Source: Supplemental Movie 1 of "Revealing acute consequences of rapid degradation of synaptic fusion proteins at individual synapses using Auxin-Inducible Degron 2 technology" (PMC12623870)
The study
The authors express synaptic scaffold proteins fused to the fluorescent protein mTurquoise2 (mTurq2) and a plant-derived mAID degron in primary rat cortical neurons. The neurons also express OsTIR1(F74G), a ubiquitin ligase component designed to recognise mAID only when the small molecule 5-Ph-IAA is present. Individual neurons and synapses are followed live.

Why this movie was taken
It is part of the basic test of the system. Per the supplement, it shows time lapses of neurons expressing PSD-95:mTurq2:mAID or mAID:mTurq2:GKAP (excitatory postsynaptic scaffolds), or mAID:mTurq2:Gephyrin (inhibitory postsynaptic scaffold). Signal reports the named fusion protein. Title cards name the protein; the clips seem to run one after another, but their order is unsure. Confocal imaging at about 37 °C, probably maximum projections of 10–15 planes 0.8 µm apart. Cards give 1 h between frames. In these experiments, baseline images precede addition of 200 nM 5-Ph-IAA; the frame of addition and the scale are not known.

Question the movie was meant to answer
How does the fluorescence of each fusion protein behave over time and across the neuron around 5-Ph-IAA addition?

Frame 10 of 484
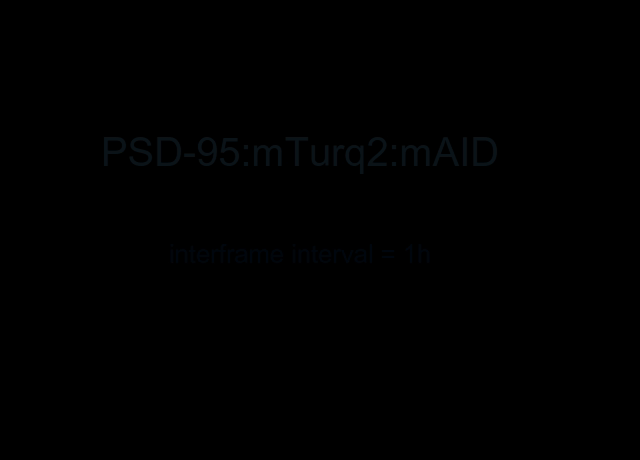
The first neurons to be followed express PSD-95:mTurq2:mAID, but only the title card naming this fusion and the 1 h interval is visible so far, so the state of the cells cannot yet be read.

PSD-95 is a major scaffold of excitatory postsynapses. From other work, it is known to be held under the spine membrane by palmitoylation and to use its PDZ domains to anchor AMPA receptors, through their auxiliary subunits, and NMDA receptors. GKAP links PSD-95 to the deeper Shank layer, while gephyrin does a comparable job at inhibitory synapses, clustering glycine and GABA-A receptors. Individual scaffold molecules exchange between synapses and the surrounding dendrite, and the cell slowly replaces them by synthesis and degradation, so a synapse can outlast its molecules.

The experiment tests whether that balance can be tipped on command. 5-Ph-IAA should act as a molecular glue between mAID and OsTIR1(F74G), which joins the neuron's own SCF ubiquitin ligase; the tagged scaffold would then be ubiquitinated and sent to proteasomes. mTurq2 signal reports the amount and location of the fusion protein, not of untagged endogenous scaffold. The thing to watch is whether synaptic clusters, dendritic shafts and soma change together, or whether packing in the postsynaptic density shields some molecules.

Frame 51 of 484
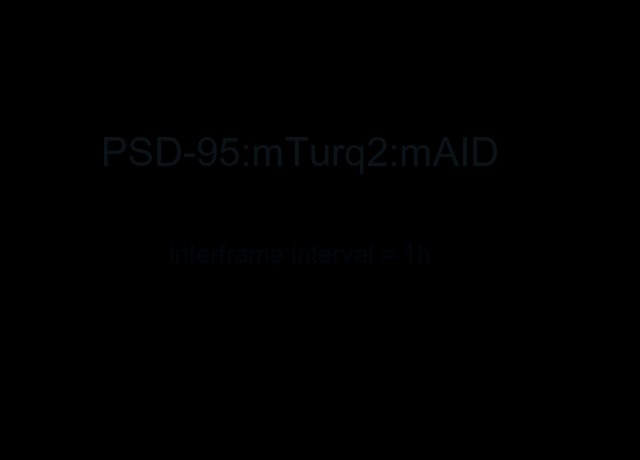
No neuron has appeared yet, so nothing can be said about the PSD-95 fusion's level or location. Only the title card brightened and faded, which says nothing about protein loss, and no experimental hours can be counted from it.

The fusion's name does tell us something about its design. mTurq2 and mAID follow PSD-95, at its C-terminus, which leaves free the N-terminal cysteines known to be palmitoylated for membrane and synaptic targeting. The tagged scaffold should therefore still be able to reach spines, and the first baseline images can test this: correct targeting would give discrete puncta along dendrites over a weaker shaft signal. With hourly sampling, exchange of single molecules between synapses, which other work places at minutes to hours, will be largely averaged out, while net gain or loss of the fusion should be readable.

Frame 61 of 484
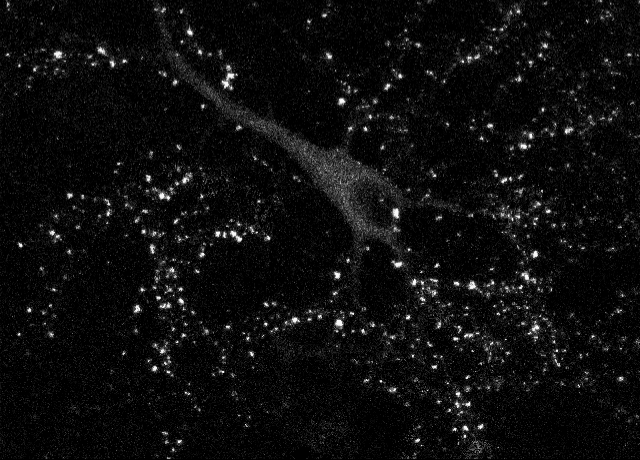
The neuron has gathered its PSD-95 fusion into hundreds of discrete puncta, most of them strung along dendrites whose shafts are barely visible. This is the targeting predicted from the free N-terminus, and the puncta are most likely excitatory postsynapses. They differ widely in brightness, as expected if synapses hold different amounts of scaffold. A dilute pool fills the soma and the thick main dendrite, which carries few puncta near the cell body; in pyramidal neurons that stretch is typically spine-poor. The nucleus is dimmer than the cytoplasm, at roughly a third of its signal, which fits a fusion of roughly 115 kDa (PSD-95 is 80.5 kDa by sequence, PMC8844826), too large to pass freely through nuclear pores.

This is probably a baseline image, though the time of 5-Ph-IAA addition is not marked. If so, OsTIR1(F74G) without its ligand leaves plenty of fusion intact. One time point cannot show turnover, but it gives two pools to compare: dense synaptic clusters and the dilute somatic and dendritic pool. The brightest puncta, about a fifth of those counted, reach display saturation, which could hide small early losses in them.

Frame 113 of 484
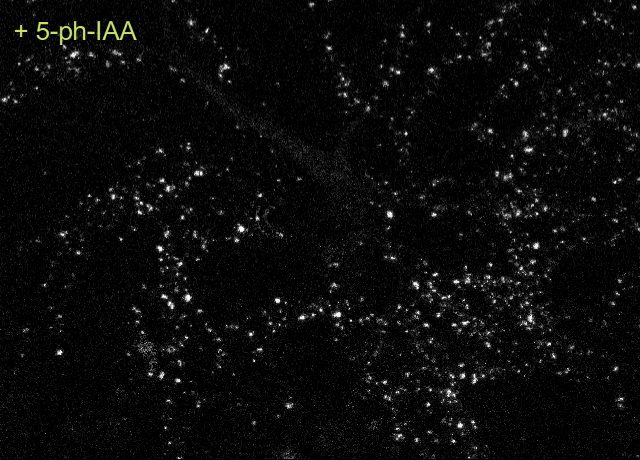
5-Ph-IAA has now been added, and the neuron has lost most of its dilute PSD-95 fusion while its puncta largely remain. Before the drug, through thirteen images, soma and main dendrite kept a nearly steady signal as individual puncta shifted modestly. This confirms that frame 61 was baseline and argues against gradual bleaching. In the first image under the drug, no more than about an hour after the last baseline image if the 1 h interval holds, the soma has fallen to about a fifth of its signal, its nuclear outline has vanished and the main dendrite is a faint trace. Most puncta have dimmed, typically by a quarter or less, but keep their arrangement along the dendrites.

OsTIR1(F74G) is probably marking freely diffusing fusion for proteasomes first, including newly made molecules in the soma. In hippocampal neurons, a diffusible mAID reporter halved within about 18 minutes at 200 nM 5-Ph-IAA (PMC7659001), so an almost empty soma within an hour is plausible. Synaptic fusion, held by palmitoylation and PDZ contacts, may be less accessible, or may have to unbind before it is destroyed. The display floor alone does not explain the difference, because puncta that began no brighter than the soma kept about three quarters of their signal.

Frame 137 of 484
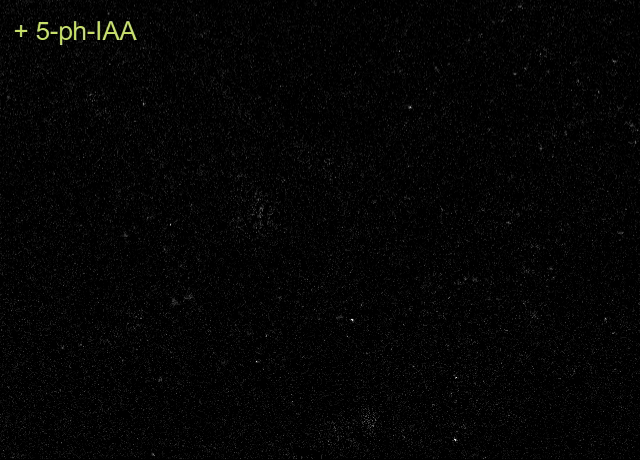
The neuron has now cleared nearly all of its synaptic PSD-95 fusion, so packing in the postsynaptic density delayed the loss at most and gave no lasting protection. Puncta along all dendrites dimmed together and in place over at least six successive images, roughly six hours or more if the 1 h interval holds. The brightest puncta stayed visible longest, as a similar fractional loss everywhere would predict. Only traces remain near the noise level.

Shafts and soma did not brighten as puncta faded, so the fusion was destroyed rather than redistributed. Probably molecules leaving the synapse are ubiquitinated and degraded before they can rebind, which would let exchange set the pace. Degradation inside the spine would look the same.

The steady baseline argues against bleaching alone. With no other marker, though, synapse loss or declining cell health cannot be excluded, and endogenous PSD-95 is invisible here, so dark puncta need not mean lost synapses.

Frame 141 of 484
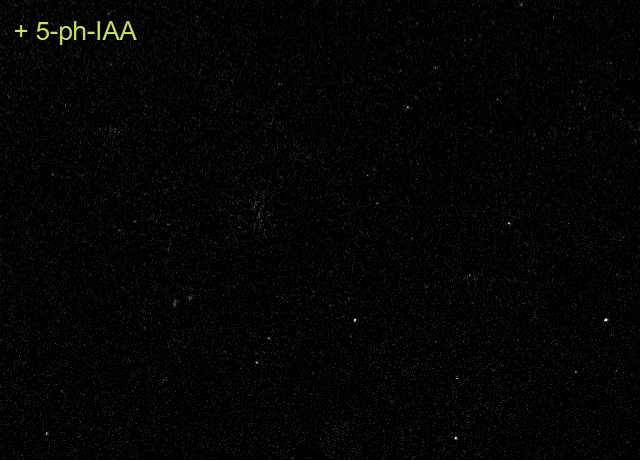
The neuron holds its PSD-95 fusion at the depleted level, with no shaft or soma signal returning and no puncta refilling along the former dendrites. Most of the faint dendritic puncta still traceable one image earlier have sunk further toward the noise, leaving on average about one percent of the baseline synaptic signal. If the neuron is still making the fusion, degradation under 5-Ph-IAA is probably keeping pace with synthesis, so that new molecules are destroyed before they can refill synapses. A halt in synthesis would look the same, and only washing out the ligand could separate the two.

A neighbouring pair of faint spots on a dendritic branch sits where bright puncta sat at baseline, so it is probably residual synaptic fusion. The other leftovers are less convincing. Diffuse patches come and go between the two images, and a finely striped patch beside the former soma was already there before the drug, which suggests an optical artefact rather than fusion. Some pinpoint spots brighten or shift slightly, which fits neither steady degradation nor fixed detector noise. At this signal level the display cannot fix how much survives, so "nearly all" remains the safe reading.

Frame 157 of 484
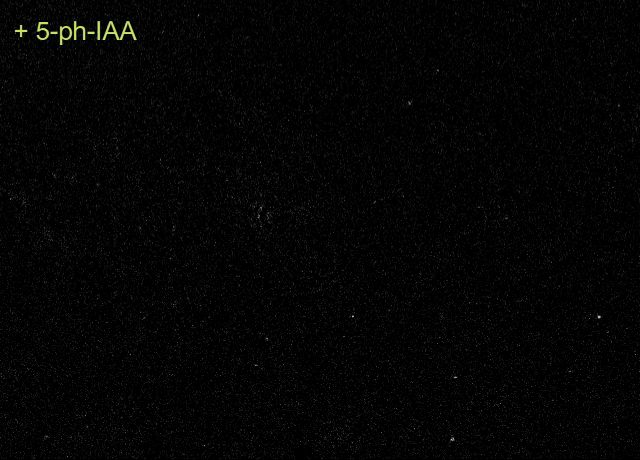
The neuron keeps its PSD-95 fusion depleted through four further images, about four hours if the 1 h interval holds, while the last synaptic traces sink into the noise. The pair of faint spots on the dendritic branch drops to about half in the first of these images, leaving one weak spot, and both are then lost. These spots were among the brighter puncta at baseline and had faded alongside the rest, so their late disappearance needs no separate, slowly degraded pool: the same fractional loss each hour would leave the brightest clusters visible longest. A few tightly bound molecules leaving late cannot be excluded, and bleaching or a small focus shift could also remove signals this weak.

No dendrite regains puncta, so any continuing synthesis of the fusion is still matched by degradation; lost synthesis remains possible.

Several pinpoint spots persist through the whole interval and drift by small amounts in different directions, so they are probably objects in the culture. Whether these are stubborn synaptic clusters or autofluorescent debris cannot be told, but unlike the dendritic puncta they show no common decline.

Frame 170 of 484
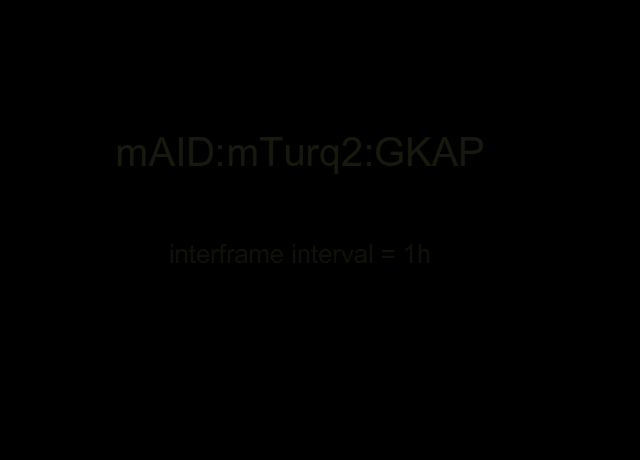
The PSD-95 neuron was last seen still depleted, and its clip ended without a ligand washout. Whether the fusion can be remade and refill synapses therefore remains untested here. The movie now moves to neurons expressing mAID:mTurq2:GKAP, but only the title card is visible, so the new darkness says nothing about GKAP loss.

The tag now sits at GKAP's N-terminus, leaving free the C-terminal motif known to bind Shank's PDZ domain; repeats nearer the N-terminus bind PSD-95's guanylate kinase domain. If these contacts tolerate the tag, baseline images should show dendritic puncta. Unlike PSD-95, GKAP is not known to rely on palmitoylation and is held mainly by protein partners. Other work also shows that neurons ubiquitinate GKAP and send it to proteasomes during activity. It may therefore be at least as accessible to the degron, but its deeper position between PSD-95 and Shank could slow its release. Hourly images can compare synaptic and somatic loss.

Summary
Neurons normally keep scaffolds at synapses by balancing synthesis, exchange and degradation. Here the fusion's degradation should become inducible: 5-Ph-IAA brings mAID to OsTIR1(F74G), leading to ubiquitination and proteasomal destruction.

At baseline (frames 61–112, thirteen images), the neuron concentrated PSD-95:mTurq2:mAID in dendritic puncta, most likely excitatory postsynapses, with a dilute pool in the soma and main dendrite. Signal was nearly steady until 5-Ph-IAA, first marked at frame 112. In the first image under the drug (frame 113) the soma had fallen to about a fifth, while puncta typically kept three quarters or more. Over six further images, about six hours, puncta faded in place, losing roughly 40–50% per image; only a few percent remained by frame 137. No signal built up in shafts or soma, which supports destruction over redistribution. Depletion held through the end of the clip (frame 160), as the last synaptic traces sank into the noise.

The later clips show the same outcome. The GKAP neuron (frames 221–320) had a bright soma and many small dendritic puncta; in its first drug image (frame 253) the soma kept about 30% and puncta 40–50%, and both were below about 10% by frame 265. The gephyrin neuron (frames 381–484) was already dimmer in the first image labelled with the drug (frame 405), fell to about a fifth in soma and puncta by frame 409 and to about 3% by frame 413. Large clusters on one process near its soma were among the last to go.

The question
The movie answers it fairly clearly. All three fusions were clustered and broadly stable before 5-Ph-IAA, then fell to near background throughout the neuron and stayed low without visible recovery. The order across compartments differed: the soma cleared well before puncta for PSD-95, somewhat before for GKAP, and not before for gephyrin, whose puncta kept about 60–65% and soma about 80% at frame 405. Synaptic loss was slowest for PSD-95, which roughly halved every hour or slightly longer.

The exact minute of addition within the hourly interval is not shown, so early rates are only bounds, and each fusion is represented by one neuron. There is no no-ligand or OsTIR1-free control, no cell marker and no washout, so ligand specificity, neuronal health and reversibility are not tested.

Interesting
1. Dilute PSD-95 fusion disappeared before synaptic fusion. Postsynaptic binding or palmitoylation may delay access to OsTIR1 or the proteasome. Confidence is fairly high for the order, because puncta that began no brighter than the soma kept about three quarters of their signal while the soma lost four fifths; it is low for the mechanism. Compare a palmitoylation-deficient mutant if enough of it still reaches synapses, with images every few minutes.

2. PSD-95 puncta across the dendrites dimmed together and in place, with similar fractional loss at middle and far distances from the soma. Degradation capacity may be similar along the dendrites, with either unbinding or local proteolysis setting the pace. Confidence is high for the pattern, low for the mechanism. Compare each synapse's FRAP exchange with its loss rate, and add a second postsynaptic marker to see whether synapses persist.

3. GKAP and gephyrin left their puncta faster than PSD-95. They may exchange faster at synapses, or tag position, expression level or OsTIR1 level may differ between cells. Confidence is moderate for the difference in these neurons, low for its cause. Measure many cells with matched OsTIR1 levels and compare loss with FRAP for each scaffold.

